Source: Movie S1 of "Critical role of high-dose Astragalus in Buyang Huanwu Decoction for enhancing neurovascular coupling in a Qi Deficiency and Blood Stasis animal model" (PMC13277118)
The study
The authors use a mouse model of chronic cerebral ischaemia (carotid artery occlusion with systemic hypotension, plus sleep deprivation) and compare a herbal decoction made with a high or a low dose of Astragalus. Among other tests, they image neurons and blood vessels in the living brain.

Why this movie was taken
It illustrates the two-photon imaging method. An awake, head-fixed male C57BL/6J mouse is filmed through a cranial window over the barrel cortex while a motor-driven device stimulates its whiskers. Neurons express the calcium sensor jGCaMP7s from a virus (pAAV-hSyn-jGCaMP7s-WPRE; green, brighter when calcium rises). Blood plasma is labelled with injected TRITC-Dextran, 155 kDa (red). There is one panel; on-screen labels mark the neurons, the vessel and whisker stimulation, and a dashed circle is drawn at the vessel. Trials were 200 consecutive frames covering before, during and after stimulation; the frame interval is not stated. Scale bar 10 µm. The treatment group of this mouse is not stated.

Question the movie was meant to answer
How do the neuronal calcium signal and the vessel behave before, during and after whisker stimulation?

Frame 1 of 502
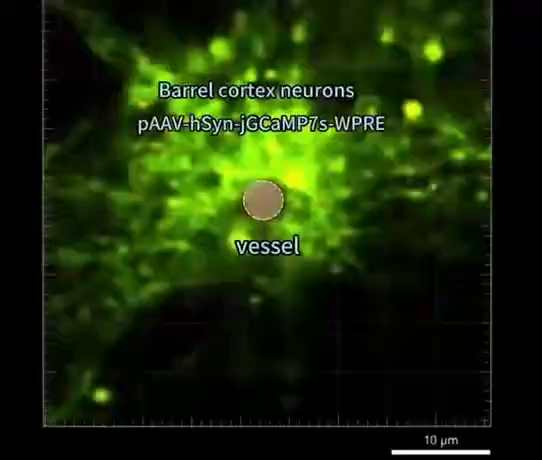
In the barrel cortex, whisker deflection normally drives trigeminal and then thalamic input into a column of neurons, whose firing opens calcium channels. Active neurons, interneurons and astrocytes then release signals such as nitric oxide, prostaglandins and potassium. In other work these relax the mural cells of arterioles and of the first capillary branches, with overlapping onsets, while deeper capillaries barely change diameter (PMC8270975), so that blood supply follows demand. The experiment probes this neurovascular coupling, which chronic ischaemia can weaken. jGCaMP7s reports neuronal calcium, and the large dextran should stay in plasma and outline the lumen while the blood–brain barrier is intact.

The tissue is probably at its pre-stimulus baseline, since no whisker-stimulation label is shown. Neuronal processes already carry jGCaMP7s signal, strongest in a dense patch around the marked vessel, with scattered bright spots about 2 µm wide that are probably dendrites or axonal swellings cut across. That signal could reflect spontaneous activity in an awake mouse, or simply high sensor expression; one frame cannot separate them. The marked circle spans about 4 µm, capillary-sized if it traces the lumen, but its fill hides the plasma signal, so true diameter cannot be judged. The dark area beneath lacks sensor signal, perhaps because a larger vessel occupies or shadows it, or because few neurons there were infected.

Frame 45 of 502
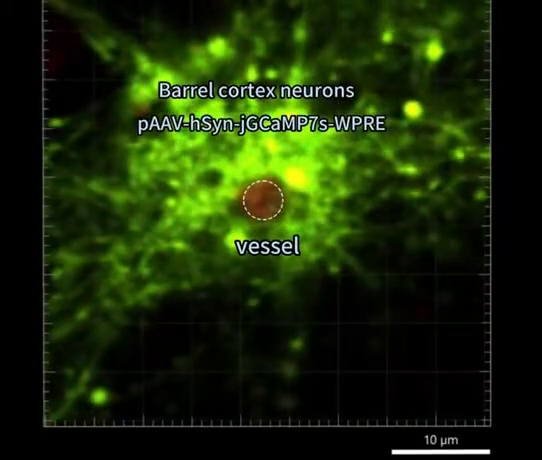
The neurons and vessel appear to stay at baseline, with no stimulation label and no sustained rise in jGCaMP7s across the neuropil. The dense patch and most bright spots persist, so much of this signal probably reflects sensor expression and resting calcium rather than one passing burst of firing. Fine neurites look crisper, but this is probably video compression, not new activity.

The drawn fill over the vessel fades away, revealing TRITC-dextran in a roughly round lumen, as expected for a vessel cut across its axis. Plasma signal reaches slightly beyond the dashed circle on one side, so the circle only approximates the lumen; its darkening is not dilation or a flow change.

The dark region beneath shows almost no dextran and a few faint jGCaMP7s spots, which weakens my earlier idea that a large vessel fills it. Sparse labelling, or shadowing by a vessel above, remains possible.

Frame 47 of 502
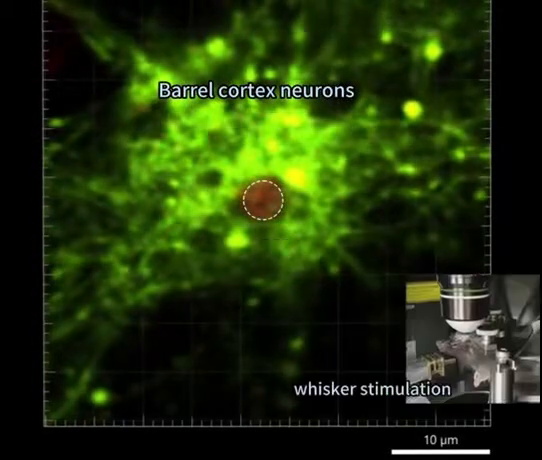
The whisker-stimulation label and a view of the mouse under the objective now appear, but neither the neurons nor the vessel visibly respond yet. The neuropil keeps the same jGCaMP7s pattern. The bright spots above and below the vessel were hidden behind labels that have just been removed, so they are not newly active processes.

The TRITC-dextran lumen also keeps its width against the dashed circle, so no dilation is visible. Its slightly uneven plasma signal could reflect passing red cells, which exclude dextran, but noise is equally possible.

This lack of change fits the expected order. In other work, whisker input reaches barrel cortex within about 10 ms, jGCaMP7s brightens over tens to hundreds of milliseconds, and vessels usually begin widening after several hundred milliseconds or more. With no stated frame interval, and a label that may not mark the exact onset, this frame cannot show a failed response. It serves best as a reference for what follows.

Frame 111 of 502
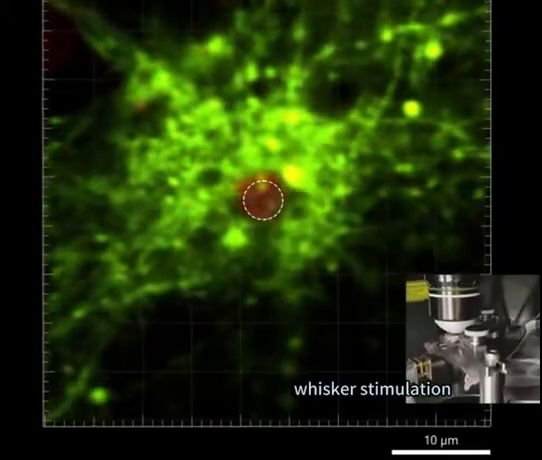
During whisker stimulation, one neurite beside the dense patch becomes visible as a long, beaded strand and stays visible, while the patch itself shows no matching rise in jGCaMP7s. The beads suggest an axon with boutons, and calcium entering during repeated firing could brighten it. A small focal shift is at least as likely: several bright spots move together by a fraction of a micrometre, another neurite sharpens on the far side of the patch, and awake mice often move when their whiskers are touched. A broad, whisker-driven response is therefore not shown.

The TRITC-dextran signal now extends further beyond the circle on its upper side, with little change opposite, and a small spot appears at the lumen's edge. The vessel could be dilating, as neurovascular coupling predicts, but a one-sided change also fits tissue movement or a slanted vessel entering a new plane. A sustained, two-sided widening would favour dilation.

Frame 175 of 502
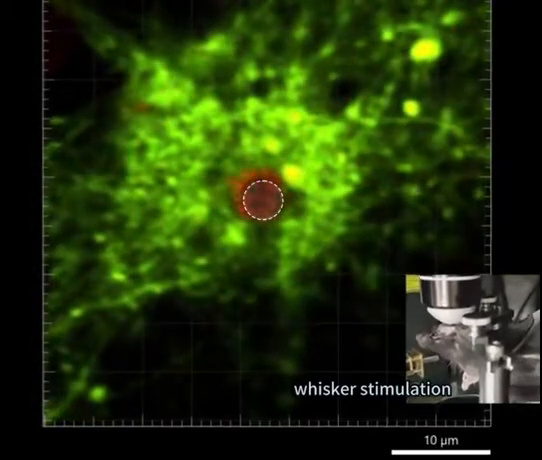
The capillary-sized vessel may now be dilating under continued whisker stimulation. Its TRITC-dextran profile spreads gradually beyond the fixed circle, above and to one side, widening from roughly 4.5 to 5.5 µm. The bright spots beside it hold their positions, so simple sideways drift is a poor explanation. The opposite edge barely moves, however, so a slanted lumen entering a new plane remains possible. The circle's drawn fill fades in and out, so brightness inside it says nothing about plasma or flow.

The neuropil brightens by about 7% on average, unevenly and much less within the dense patch, which could be summed calcium entry into many active neurites. Yet the beaded strand and the spot below the vessel blur, while one distant spot widens from about 2.5 to 2.9 µm and its neighbour does not. That spot is already at the top of the display range, so added calcium signal would also widen its outline; a slow axial focal shift could do the same. Neurovascular coupling is therefore plausible here, but not isolated from movement; return of the lumen after stimulation, with stable landmarks, would strengthen it.

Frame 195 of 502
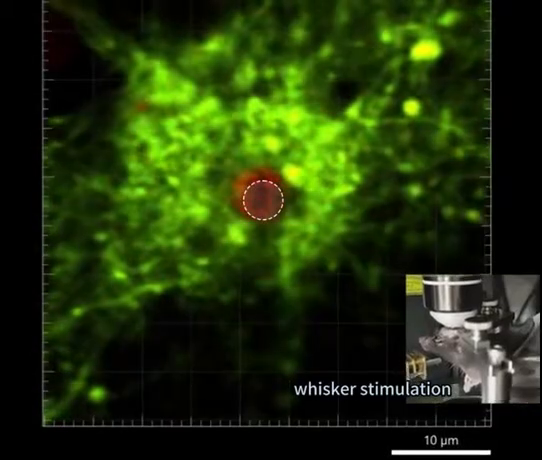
The vessel holds its wider profile while whisker stimulation continues, but shows no clear further dilation. The TRITC-dextran still extends above and to one side of the fixed circle, about 5 to 5.5 µm across, while the opposite edge stays near the circle. Its outer margin flickers, as passing red cells or noise could cause, without steady growth. A plateau would fit relaxed mural cells kept open by continuing neuronal and astrocytic signals. A slanted vessel settled in a slightly different plane would look the same, so the one-sided shape still leaves dilation unproven.

The neurons around it show no sustained further jGCaMP7s rise. Two small spots away from the vessel look brighter at the end, perhaps from calcium entering individual boutons or dendrites, but this is too brief to count as a response. Neuronal calcium could have peaked earlier and adapted, yet no clear peak was seen in the frames shown so far.

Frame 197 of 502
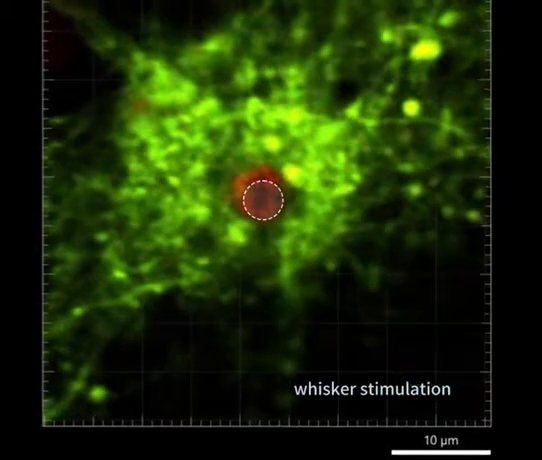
The vessel and neurons did not visibly change over these two frames. The TRITC-dextran lumen keeps its wider, one-sided profile beyond the circle, and the small differences along its upper margin are no larger than the earlier flicker. The jGCaMP7s pattern in the dense patch, the beaded strand and the bright spots is also the same, so neither a new calcium rise nor a decline is seen.

The view of the mouse has gone but the stimulation label remains, so this does not establish that whisker input has stopped. The tissue it covered contains almost no jGCaMP7s or dextran signal, so the dark region simply continues there, still through sparse labelling or shadowing.

This makes a useful reference for recovery. In other work, jGCaMP7s signal falls within about a second or so after firing stops, while vessels usually take several seconds to narrow. A lumen that shrinks back while nearby neurites stay in focus would favour true dilation over a shift in plane.

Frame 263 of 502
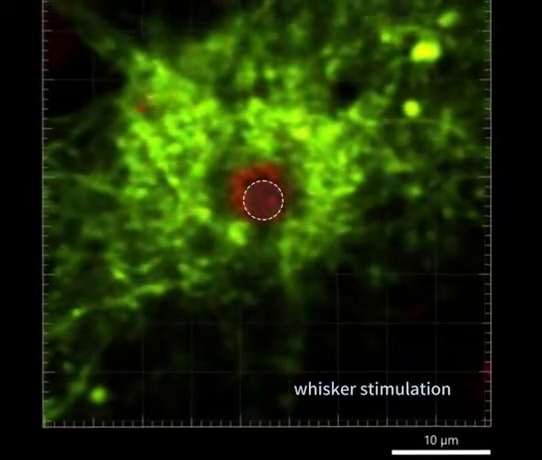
One neurite away from the vessel fires what looks like a genuine calcium transient, while the vessel keeps widening. At about frame 206 a straight process, roughly 6 µm long in view, almost triples its jGCaMP7s signal within one acquired image. Its fainter stretch toward the dense patch joins almost at once. The signal then fades in place, half gone after about 15 movie frames and back to baseline by about frame 240. A fast rise, slow decay and full return are what jGCaMP7s gives after a burst of firing, and the tissue on either side does not change, which argues against a focal shift here. One event, long after the label appeared, could be whisker-driven or spontaneous. The dense patch shows no matching rise.

The vessel's TRITC-dextran profile grows from about 5.2 to 6 µm and now extends slightly past the circle on its formerly fixed side, the two-sided widening I said would favour dilation. Yet two bright spots touching the vessel fade out in turn without moving outward, and a dark, sensor-poor gap around the lumen opens to nearly 1 µm. Faint dextran also appears in distant dark tissue, probably other vessels entering the plane. Dilation may contribute, but around the vessel a slow axial drift explains the fading spots and opening gap better.

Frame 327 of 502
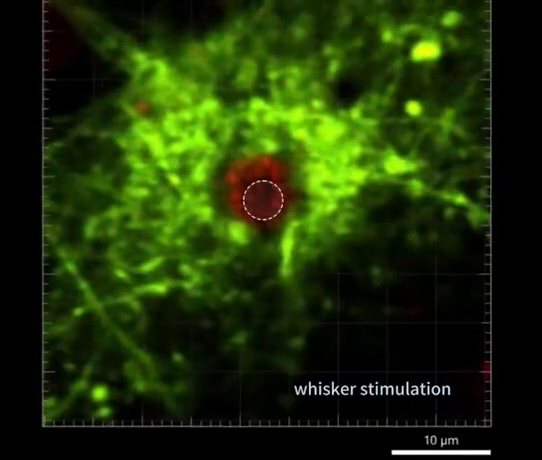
Several neurites around the vessel light up in turn and stay bright under continued whisker stimulation, the clearest run of candidate calcium entry so far. A swelling at the edge of the dense patch comes first, then a short process below the vessel, then within a few acquired images a beaded process near the swelling. Lastly a long straight neurite in previously dim tissue brightens from its far end and extends until it crosses another neurite. The tissue beside the swelling and the beaded process hardly changes as they appear, and the two distant bright spots stay nearly unchanged, so a sudden jump in focus is unlikely. Repeated firing could sustain jGCaMP7s in a few dendrites or axons without raising the whole patch, which stays level. Unlike the earlier transient, however, these processes do not return to baseline, and a tilted neurite gradually entering the plane would also seem to lengthen from one end.

The TRITC-dextran profile grows from about 6 to 6.5–7 µm, still mostly away from the circle's lower edge. This fits relaxing mural cells, but the widening was already under way before these neurites brightened and does not step with them, so they are unlikely to be its trigger. A slanted vessel in a changing plane fits too.

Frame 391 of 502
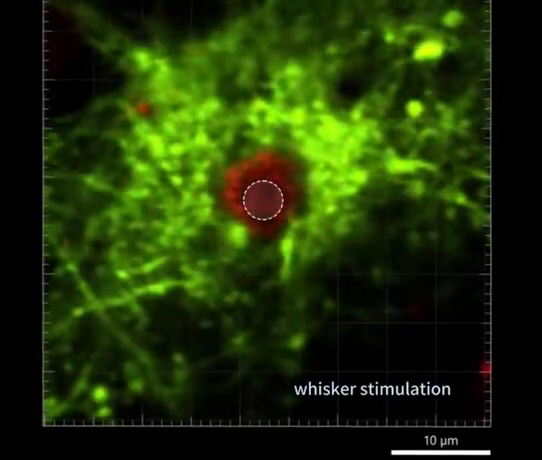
The vessel keeps widening under continued whisker stimulation, its TRITC-dextran profile reaching about 7.5 by 8.5 µm and now extending clearly below the circle as well. This more symmetrical growth fits relaxing mural cells, and the lumen expands toward a bright process below it that barely moves. Yet the profile is now well over one and a half times its early width. In other work, a single whisker dilated penetrating arterioles by about 8% and large capillaries by about 6% in anaesthetised mice (PMC8270975), and arterioles can reach 20% or more in awake animals (PMC7441569), so a changing plane through a slanted or flaring vessel probably contributes. My "capillary-sized" label is now doubtful; a small arteriole or venule is possible.

The neurons do not follow the vessel upward. The long straight neurite, the outer strand beyond the patch and parts of the patch dim, while a crossing neurite sharpens. Adaptation could lower calcium in some processes, but this mixed change, with dextran strengthening in two distant vessel profiles, favours axial drift.

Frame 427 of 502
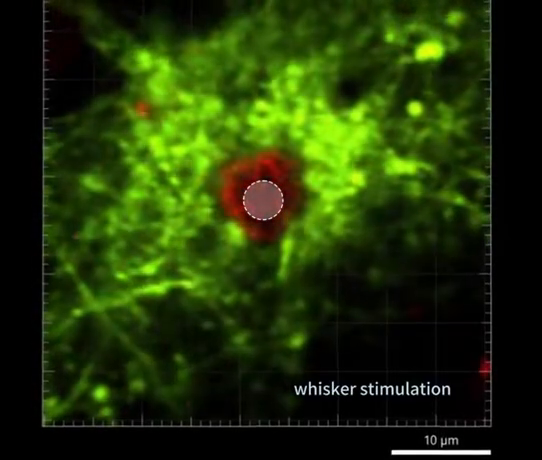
The vessel keeps widening at its earlier average pace while the stimulation label stays on, pausing at first and then growing again. Its TRITC-dextran profile reaches about 8 by 9.5 µm, with the outline becoming lobed and tapering at its lower end rather than expanding as a rounder disc. Relaxing mural cells could drive this, but a slanted or branching vessel cut at a new level fits the shape at least as well. The dextran is brightest along the rim and patchy inside, perhaps because red cells travelling centrally exclude it, though noise could contribute.

The neuropil brightens a little along with the vessel, by about 5% across the field and 3–4% in the dense patch. The crossing neurite becomes brighter and more continuous, while the straight one beside it holds steady and the process below the vessel loses its thick upper end. Summed calcium entry into many neurites could give a small shared rise, but so could more labelled processes entering the plane, and the mixed behaviour of single neurites still favours slow axial drift.

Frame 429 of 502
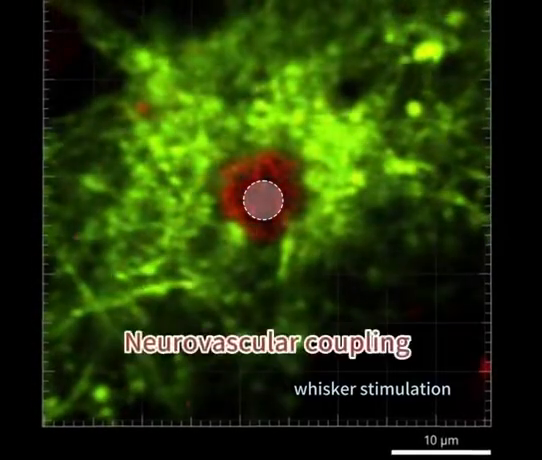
The vessel and neurons did not visibly change over these two frames. The TRITC-dextran profile stays near 8 by 9.5 µm with the same lobed outline, and only the fine plasma texture inside it shifts, as passing red cells or noise could cause. The dense patch, the crossing neurite and the short process below the vessel keep essentially the same jGCaMP7s level, and the spots and neurite now under the new title are covered, not silenced.

That title, "Neurovascular coupling", gives the authors' reading: whisker-driven neuronal activity has widened the vessel. The wider lumen during stimulation fits this, but the neuronal half is weaker. The neuropil as a whole has brightened by roughly 30% since the label appeared, but as a slow ramp that is small in the dense patch, and the one clear transient was confined to a single neurite. Axial drift through a slanted vessel remains a rival for both. The stimulation label is still on, so recovery is untested; narrowing while nearby neurites stay in focus would still best support true dilation.

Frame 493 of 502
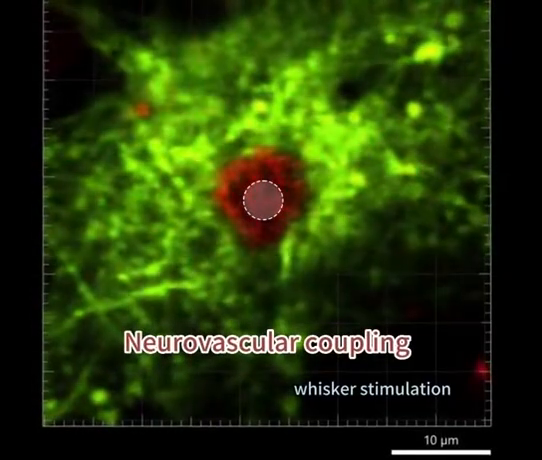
The vessel goes on widening under continued stimulation, without reaching a plateau. Its TRITC-dextran profile grows from about 8 by 9.5 to 9 by 10 µm, mostly after its upper notch begins to fill, leaving a smoother, tapering outline. Relaxing mural cells could round the lumen this way, which weakens the branching idea. Yet the width is now about twice its early value, far beyond typical whisker-evoked dilation, so a changing section through a slanted or flaring vessel probably still contributes.

The neurons show only a small further rise, about 3–4% across the field and under 1% in the dense patch. A thin process emerges along the vessel's upper side and the crossing neurite stays bright, while a bright patch at the vessel's lower flank and a distant neurite fade. The flank patch fades where it lies as dextran signal reaches it, rather than being pushed outward as an expanding wall should push it. This, and the mixed changes elsewhere, favour axial drift over shared activity.

The stimulation label remains near the movie's end, so recovery, the best test of dilation, has not been shown.

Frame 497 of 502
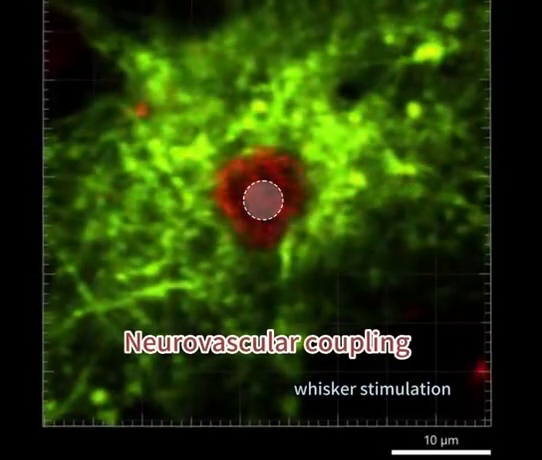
The vessel stays wide and the neurons hold steady over these few frames, with the stimulation label still on. The TRITC-dextran profile remains about 9 by 10 µm. Its lower tip looks slightly blunter in the last two frames, but this is no larger than the earlier flicker along the margin, so it does not show renewed widening. The plasma texture inside shifts a little, as passing red cells or noise could cause.

The dense patch, the crossing neurite and the short process below the vessel keep their jGCaMP7s level, so neither a calcium rise nor a decline accompanies the wide lumen. Relaxed mural cells could be holding the vessel open, but a slanted vessel resting at a stable focal depth would look the same. With only five frames left, even an immediate end to stimulation would probably leave too little time to see the vessel recover.

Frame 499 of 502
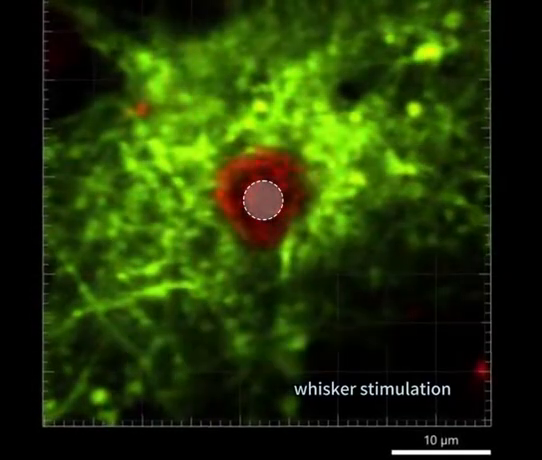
The vessel and neurons did not visibly change over these two frames. The TRITC-dextran profile stays near 9 by 10 µm, with its broad upper part and tapered lower end, while the plasma texture inside varies only as much as before. The dense patch, the crossing neurite and the short process below the vessel also hold their jGCaMP7s level.

Removing the title uncovers labelled neuropil below the vessel, including a thin neurite that slants away from the crossing point and a clump of bright processes. These were hidden rather than newly active, and because they were covered while the vessel last widened, they cannot show when any calcium change there occurred.

The stimulation label remains, so the loss of the title marks no physiological recovery. The lumen has held this width since its last growth, which fits sustained relaxation of mural cells or a slanted vessel at a steady focal depth.

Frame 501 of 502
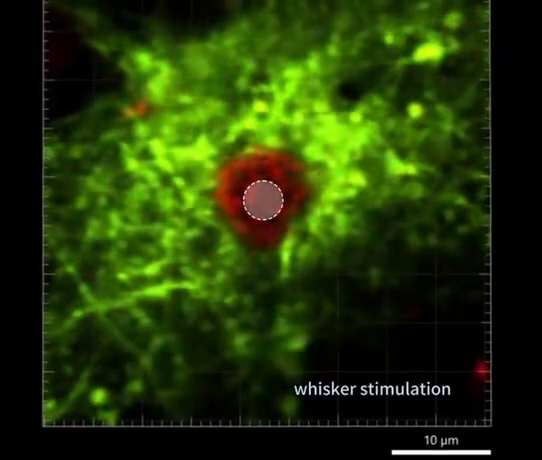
The vessel stays wide to the end of the interval, with the stimulation label still on. The TRITC-dextran profile remains about 9 by 10 µm. In the last frame its plasma texture becomes patchier and one flank slightly fuller, but this is no larger than the earlier flicker. A small dextran profile in the neuropil, probably a capillary, also becomes more clearly two-lobed in that frame. Plasma moving between red cells could do this, but so could noise or a slight tissue shift.

The neurons show no matching change: the dense patch, the crossing neurite and the short process below the vessel keep their jGCaMP7s level.

With one frame left, the movie supports a lasting, nearly linear increase in the vessel's visible cross-section, a slow brightening of the neuropil, and one clear calcium transient in a single neurite. If a 4.5 µm lumen had truly opened to 9 µm or more, neurites 6–10 µm from its centre should have been pushed outward by about 0.8–1.2 µm, yet on average they did not move. Mural-cell relaxation may contribute, but axial drift through a slanted or flaring vessel is now the stronger explanation for most of the widening. No narrowing has been seen.

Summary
In barrel cortex, whisker input drives neurons. In other work, active neurons and astrocytes then relax the mural cells of arterioles and first capillary branches (PMC8270975), so blood supply follows demand. Only frame numbers give timing here, because the frame interval is unknown. The 502 movie frames hold only about 200 distinct images, the length of one whole trial.

Before the stimulation label (frames 1–45), jGCaMP7s signal was already high and steady in the neuropil around a vessel. The label appeared by frame 47 without an immediate response. From about frame 80 the vessel's TRITC-dextran profile widened almost linearly to the end, from about 4.5 µm to 5.5 µm by frame 175, 6.5–7 µm by 327, 8 by 9.5 µm by 427 and 9 by 10 µm by 493, without a lasting plateau. The neuropil brightened slowly over the same period, by about a third on average but only about 10% in the dense patch. One neurite gave a clear calcium transient at about frame 206, and four processes lit up in turn between frames 258 and 327 and stayed visible, while others faded.

Mural-cell relaxation may have contributed to the widening. However, its near doubling, its steady course, the fading of spots beside the vessel and the absence of any outward push on surrounding neurites suggest that axial drift through a slanted or flaring vessel explains most of it. The stimulation label never disappeared.

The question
The movie answers this partly. The vessel's visible cross-section was small before stimulation (frame 45) and grew steadily during it (frames 175, 327, 427 and 493), roughly doubling in width. That direction fits neurovascular coupling. A real expansion of this size should displace neurites 6–10 µm from its centre by about 0.8–1.2 µm, but on average they did not move, so true dilation is unproven.

Neuronal calcium showed no burst shared across the field and locked to the label. It showed a gradual rise without return, which summed activity or more labelled neurites entering the plane could give, plus one single-neurite transient about 160 frames after the label. The widening was already under way before that transient and before the later sequence of brightening neurites, so these did not start it. The period after stimulation is not identified: the image count suggests that a whole trial may be shown, but the label is still on at frame 501 and neither signal recovers. One animal of unknown treatment group cannot show any treatment effect.

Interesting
A single straight neurite away from the vessel nearly tripled its jGCaMP7s signal within one acquired image, at about frame 206, and faded to half over about 15 movie frames, returning to baseline by about frame 240 while its surroundings stayed the same. I am fairly confident this is a calcium transient. Whether the whiskers evoked it is unknown; repeated trials aligned to stimulus onset would tell.

A sensor-poor gap surrounds the lumen, opening to nearly 1 µm by about frame 263 and narrowing again by 493 as dextran signal fills it. It probably contains vessel wall, astrocyte endfeet and perhaps perivascular space, none of which the neuronal promoter should label. I am fairly confident the gap exists, but not why it changed. Endfoot and mural-cell reporters, imaged as fast z-stacks, could separate wall movement from drift.

Several spots 2–3 µm wide stay bright and appear to carry signal in both channels (frames 1–501). They could be autofluorescent lipofuscin, sensor-filled swellings with bleed-through, or injured axonal varicosities. Confidence is low. Imaging before dextran injection, in mice without virus and with spectral separation would help.

